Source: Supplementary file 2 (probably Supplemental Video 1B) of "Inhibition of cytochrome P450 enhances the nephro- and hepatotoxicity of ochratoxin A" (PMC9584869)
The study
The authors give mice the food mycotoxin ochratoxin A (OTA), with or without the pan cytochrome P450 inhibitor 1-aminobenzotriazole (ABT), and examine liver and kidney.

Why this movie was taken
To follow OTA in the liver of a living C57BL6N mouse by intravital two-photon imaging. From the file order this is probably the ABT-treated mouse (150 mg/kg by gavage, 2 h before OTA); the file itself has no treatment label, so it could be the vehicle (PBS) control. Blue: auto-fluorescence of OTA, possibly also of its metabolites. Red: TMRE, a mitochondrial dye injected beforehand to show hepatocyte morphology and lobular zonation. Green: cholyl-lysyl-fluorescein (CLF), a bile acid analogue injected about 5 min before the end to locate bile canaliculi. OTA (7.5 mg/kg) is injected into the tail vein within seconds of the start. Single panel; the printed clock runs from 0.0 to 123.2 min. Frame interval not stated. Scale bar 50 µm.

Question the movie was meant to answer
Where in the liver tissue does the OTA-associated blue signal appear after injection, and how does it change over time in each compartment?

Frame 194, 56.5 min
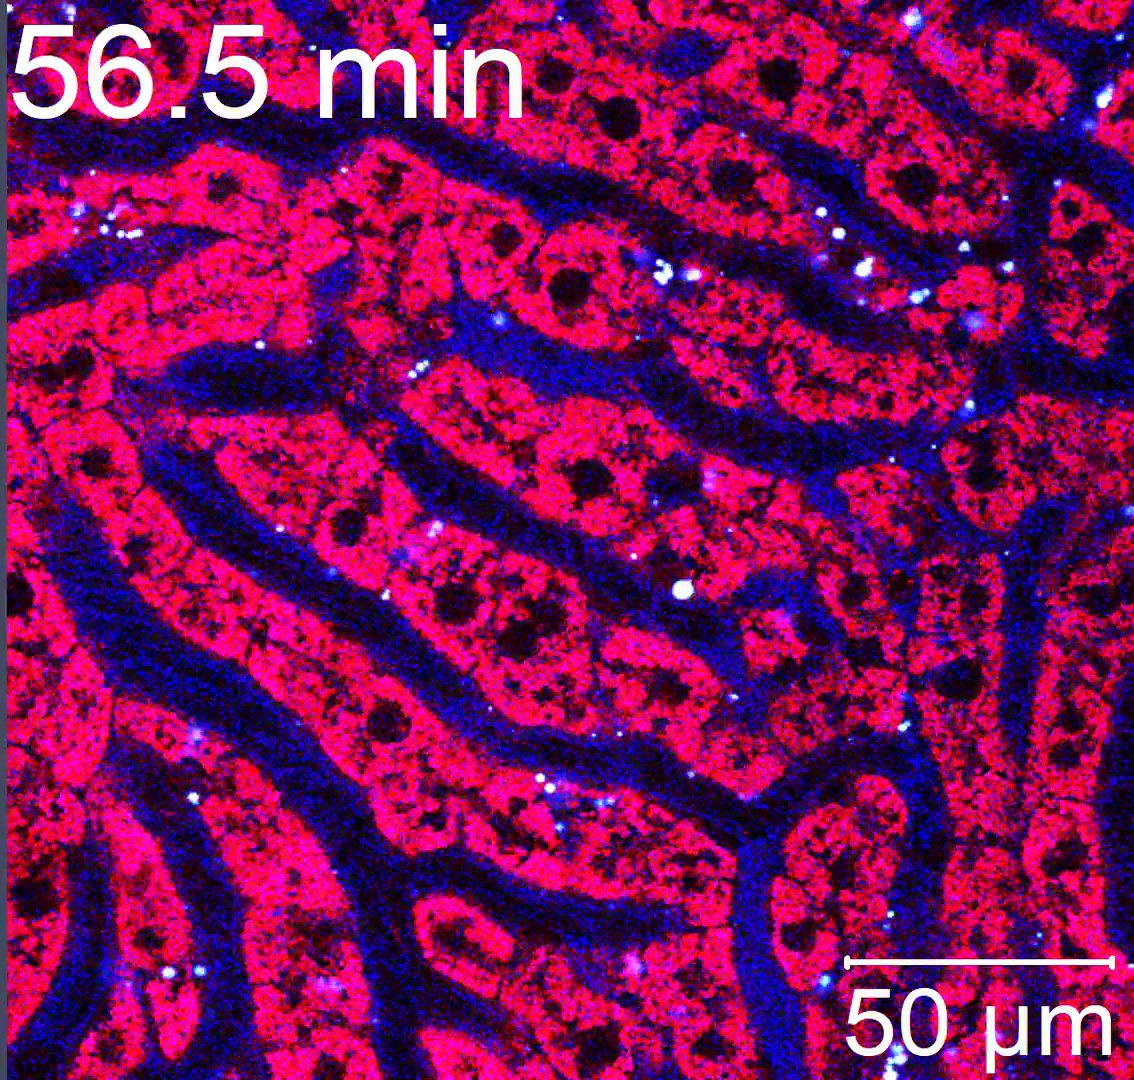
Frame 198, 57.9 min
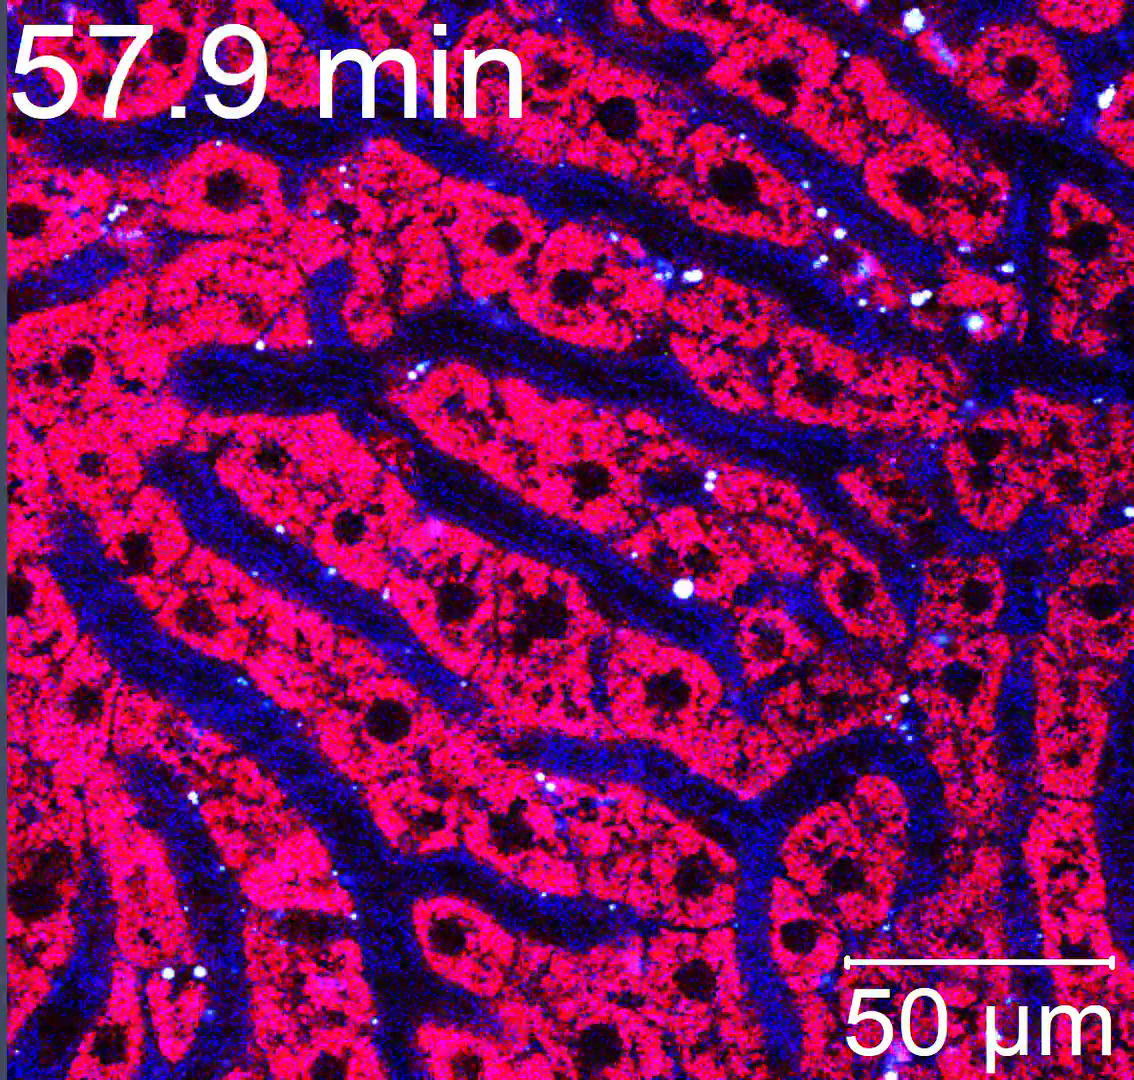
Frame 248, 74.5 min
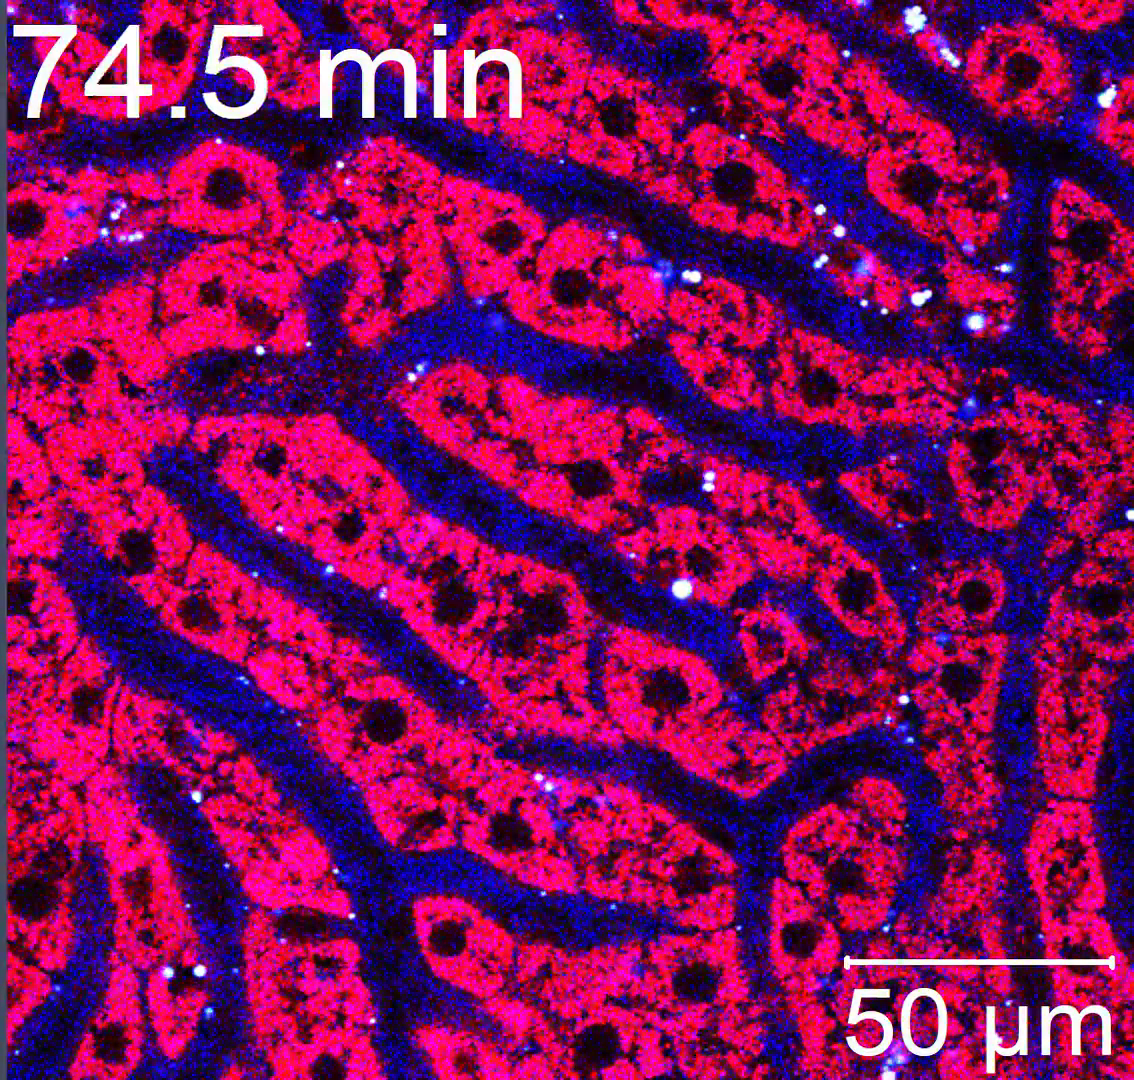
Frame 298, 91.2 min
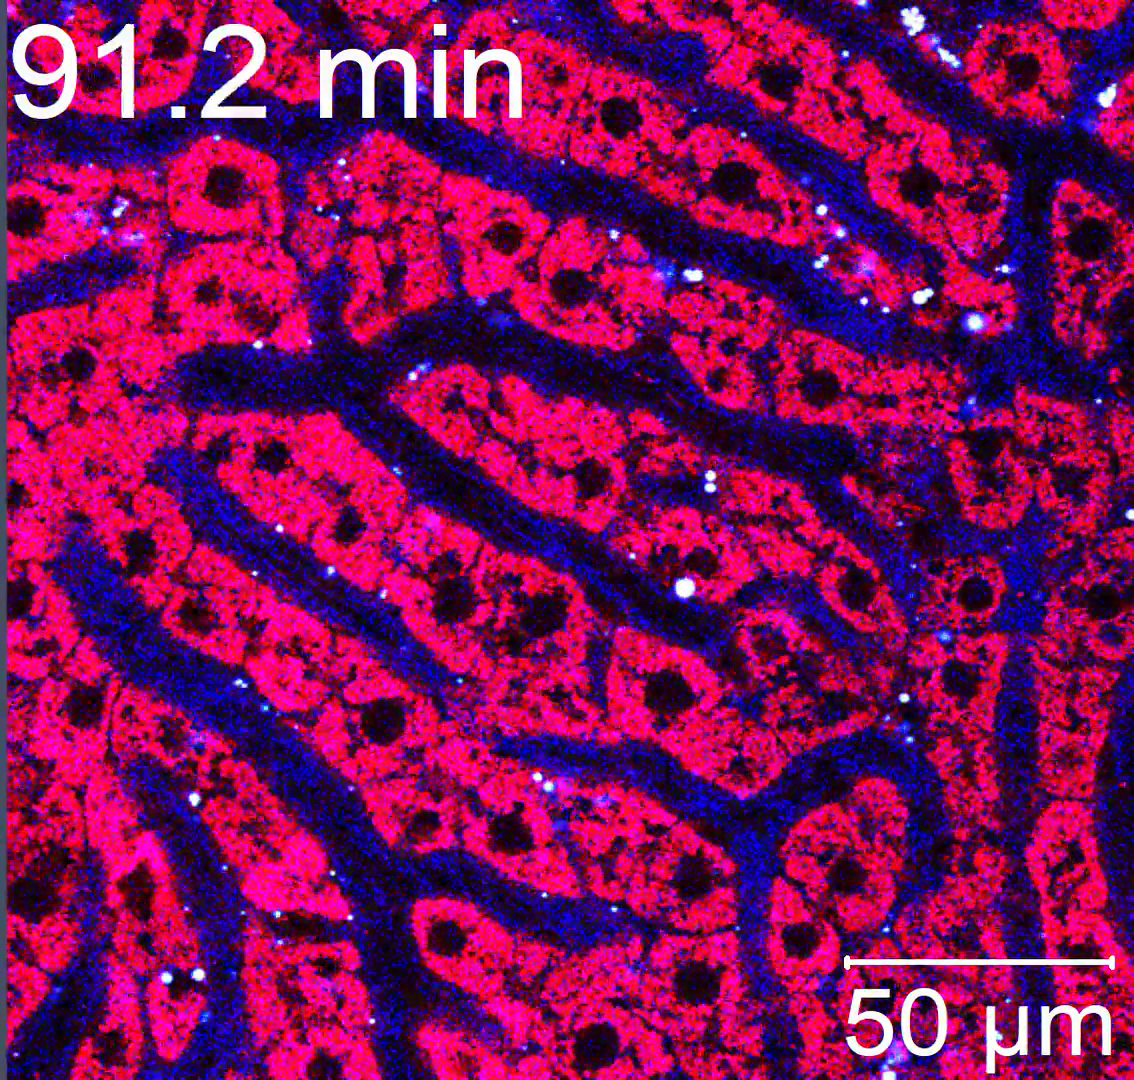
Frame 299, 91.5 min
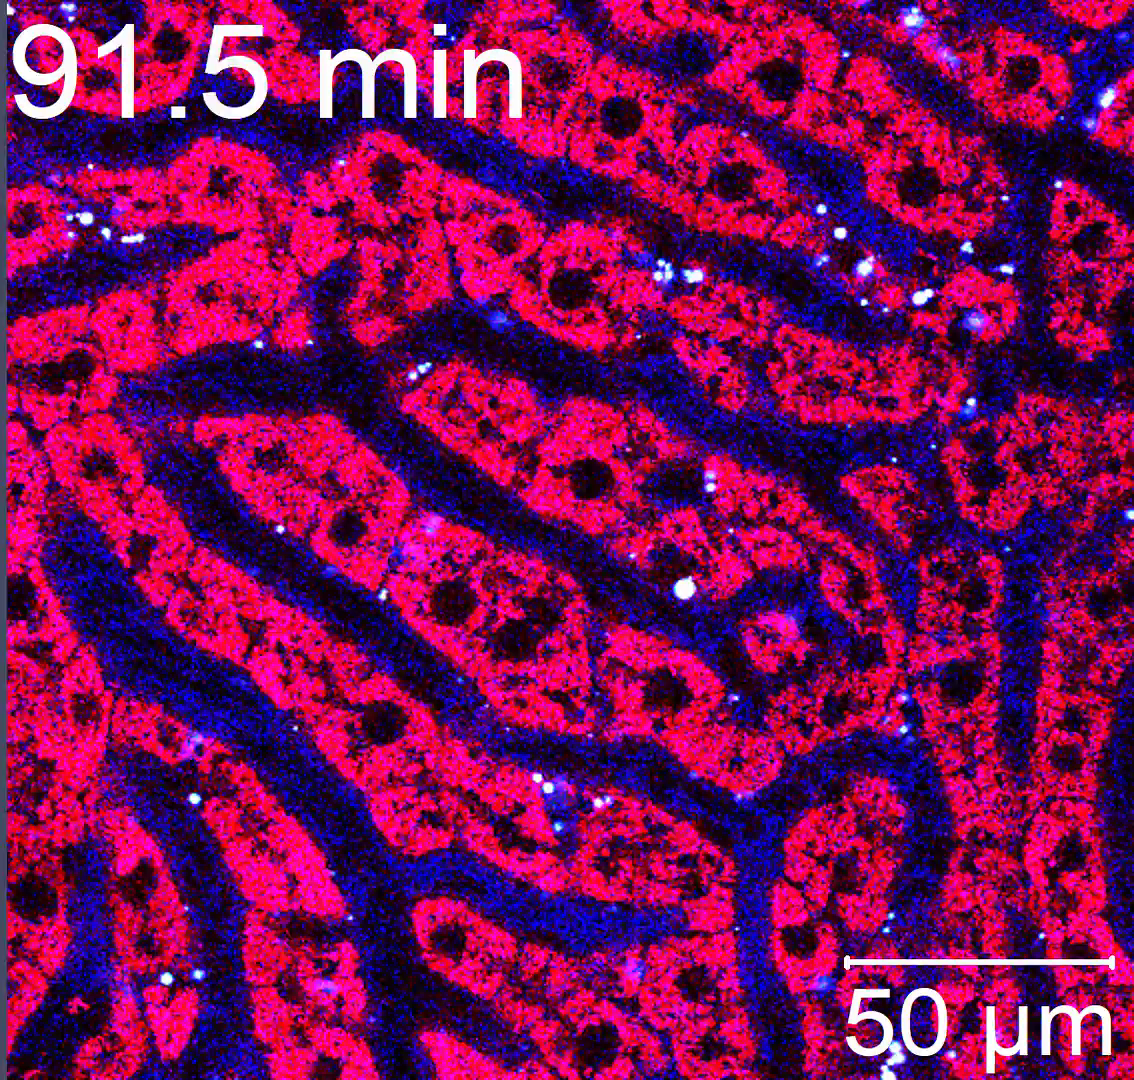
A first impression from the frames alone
Grainy TMRE-positive material fills a long stretch of sinusoid for minutes while both branches become rich in plasma. Frames: at 70.5 min grainy TMRE-positive material occupies the junction. At 74.5 min it spreads along about 30-35 µm of the limb, and both branches are evenly OTA-filled without the usual dark red-cell core. At 78.2 min the material remains, and by 81.9 min it is gone and the dark cores are back. The stretch is far longer than the single crawler. Inference: several leukocytes in a train, a leukocyte-platelet aggregate or one very large cell partly plugs the limb, letting plasma through and holding back red cells. Such a plug would change local haematocrit, oxygen and toxin delivery without changing plasma OTA.

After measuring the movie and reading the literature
Cells fill a sinusoid while branches lose red cells
In one living mouse liver, granular dye-stained cells filled up to about 35 µm of a tiny blood vessel for roughly ten minutes while two connecting branches held mostly plasma instead of red cells, one for most of that time and the other for part of it; whether the cells caused this is untested.

What could not be tested comes first. Frames 20 s apart give no red-cell flux, no cell marker was used, and there is no z-stack. The causal claim rests on one event in one mouse, and some measurements go against it.

The observation holds. TMRE-positive pixels in the limb rise from 0.3% to 7.7% of lumen in frames 231-265 and then return to 0.2%. They fill up to 35 µm of limb and junction at frame 254 and none at 267. The material is first ring-like bodies about 10 µm wide with dark centres, then loose grains, then compact bodies. Similar mobile cells gather there at frames 178-193.

The branches change too. Across the lower branch the dark trough (about 60) becomes flat at 108-122 with the edge unmoved, then returns. The dark core is probably red cells, since OTA stays in plasma. The lower branch is plasma-rich in 28 of 35 frames and the upper in 13; both together in 11 of 35, against 3 of 313 outside. 'Both branches' is therefore true only part of the time. The six largest excursions among 96 tiles are all here. The connected network rises 32%, other sinusoids 2%. Focus is ordinary.

A partial leukocyte plug, perhaps with platelets, remains the best explanation, at about 55%. Against it: material was present before the lower branch stayed bright; junction cells at 178-198 left that branch at 0.99x; limb red does not track the upper branch within the event (r 0.05); and a parallel sinusoid is raised only during the event. Disturbed flow outside the plane, gathering cells and stripping red cells, is a serious rival at about 30%. Lag analysis cannot order the two, and dye arrival only suggests left-to-right flow.

Altered toxin delivery is not supported: hepatocyte blue beside the branch did not change. Oxygen is unmeasured.

The source paper does not report this. Fig. 7, the figure of this experiment, shows stills that miss it and an unexplained hump in the ABT sinusoid trace near 70-80 min. This network probably adds to it, so sinusoidal OTA intensity may partly reflect local haematocrit. Fig. 4 shows CD45 cells only at 24 h.

Obstruction with red-cell loss is known from brain capillaries (PMC12340613), and adherent leukocytes from liver sinusoids (PMC1550823). New here is one clear liver example, absent from the one control movie. It cannot be assigned to the treatment.

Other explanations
1. Disturbed flow outside the plane that both gathers cells and removes red cells, so cells are a consequence (about 30%). For: parallel sinusoid rises only during the event; left end of the limb plasma-rich at 227-243 and 258-265; material disperses and shifts both ways. Against: other unconnected sinusoids only +2%. Needs flow data. 
2. Coincidence: a large haematocrit fluctuation with cells as passengers (about 10%). For: n = 1; blue varies by 10-20% elsewhere; junction cells at 178-198 had no lower-branch effect. Against: size, duration, simultaneous end; 315 circular shifts of limb-plus-junction red gave a maximum r of 0.39 versus 0.58 observed, though one event gives few independent samples. 
3. Obliquely cut hepatocyte or focus shift (3%). Against: pattern correlation 0.875 vs 0.862-0.892 in seven control windows; lower lumen width unchanged; grains move and leave. 
4. Whole-field plasma OTA or detector change (2%). Against: +2% vs +32%. 
Identity alternatives within the best reading: free mitochondria or debris from a damaged hepatocyte (about 10%; loose grains at 247-257 for, compact cells before and after against); one very large cell (about 5%; several separate bodies against).

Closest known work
Nearest opened: PMC12340613 (by keyword), brief capillary stalls in mouse cortex with loss of red-cell flux and oxygen; it notes that occlusions can disturb haematocrit in connected vessels by phase separation. Same: transient obstruction and local red-cell loss. Differs: brain, full stalls, mostly one time point; no plug seen filling a vessel in the passages read.
PMC1550823 (opened by keyword): leukocytes and platelets sticking in rat liver sinusoids with slower red cells in endotoxaemia; leukocytes stained with rhodamine 6G. Same: organ, adherent cells, related dye. Differs: sepsis, population counts, no single plug with plasma-filled branches in the passages read.
PMC8166722 (opened by keyword): the same group's TMRE/OTA liver imaging; passages returned contain no plugs.
Not opened: PMC8395146 (leukocyte plugging in brain after haemorrhage), PMC5958313 (Listeria foci exclude flow in liver), PMC2410252 (acetaminophen and hepatic microcirculation).
From memory, untested: older work on intermittent sinusoidal flow from leukocyte plugging; search 34 did not find it.
Left as new: a single liver example in which the filling material and the red-cell loss in two branches are seen together and end together, in an OTA transport movie.

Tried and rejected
Oblique cut, focus, registration or display change: checks. Whole-field OTA rise: a check. Second candidate at the parallel sinusoid, frames 354-378: no plug seen. Control-movie candidates: edge or tissue movement. First focus score was biased by its references and was redone. Flow direction from dye arrival: too coarse for branch order. Extra OTA in neighbouring hepatocytes: none found, no positive control. Tile scan of red events: many short events, mostly at tissue edges, not a leukocyte count. Episode test: 1 limb-filling event; the junction episode at 178-198 gave no lower-branch rise, so cells at the junction alone are not sufficient. Lag test: broad peak at zero, cannot order cause and effect. Earlier 75% for a causal plug lowered to 55%.

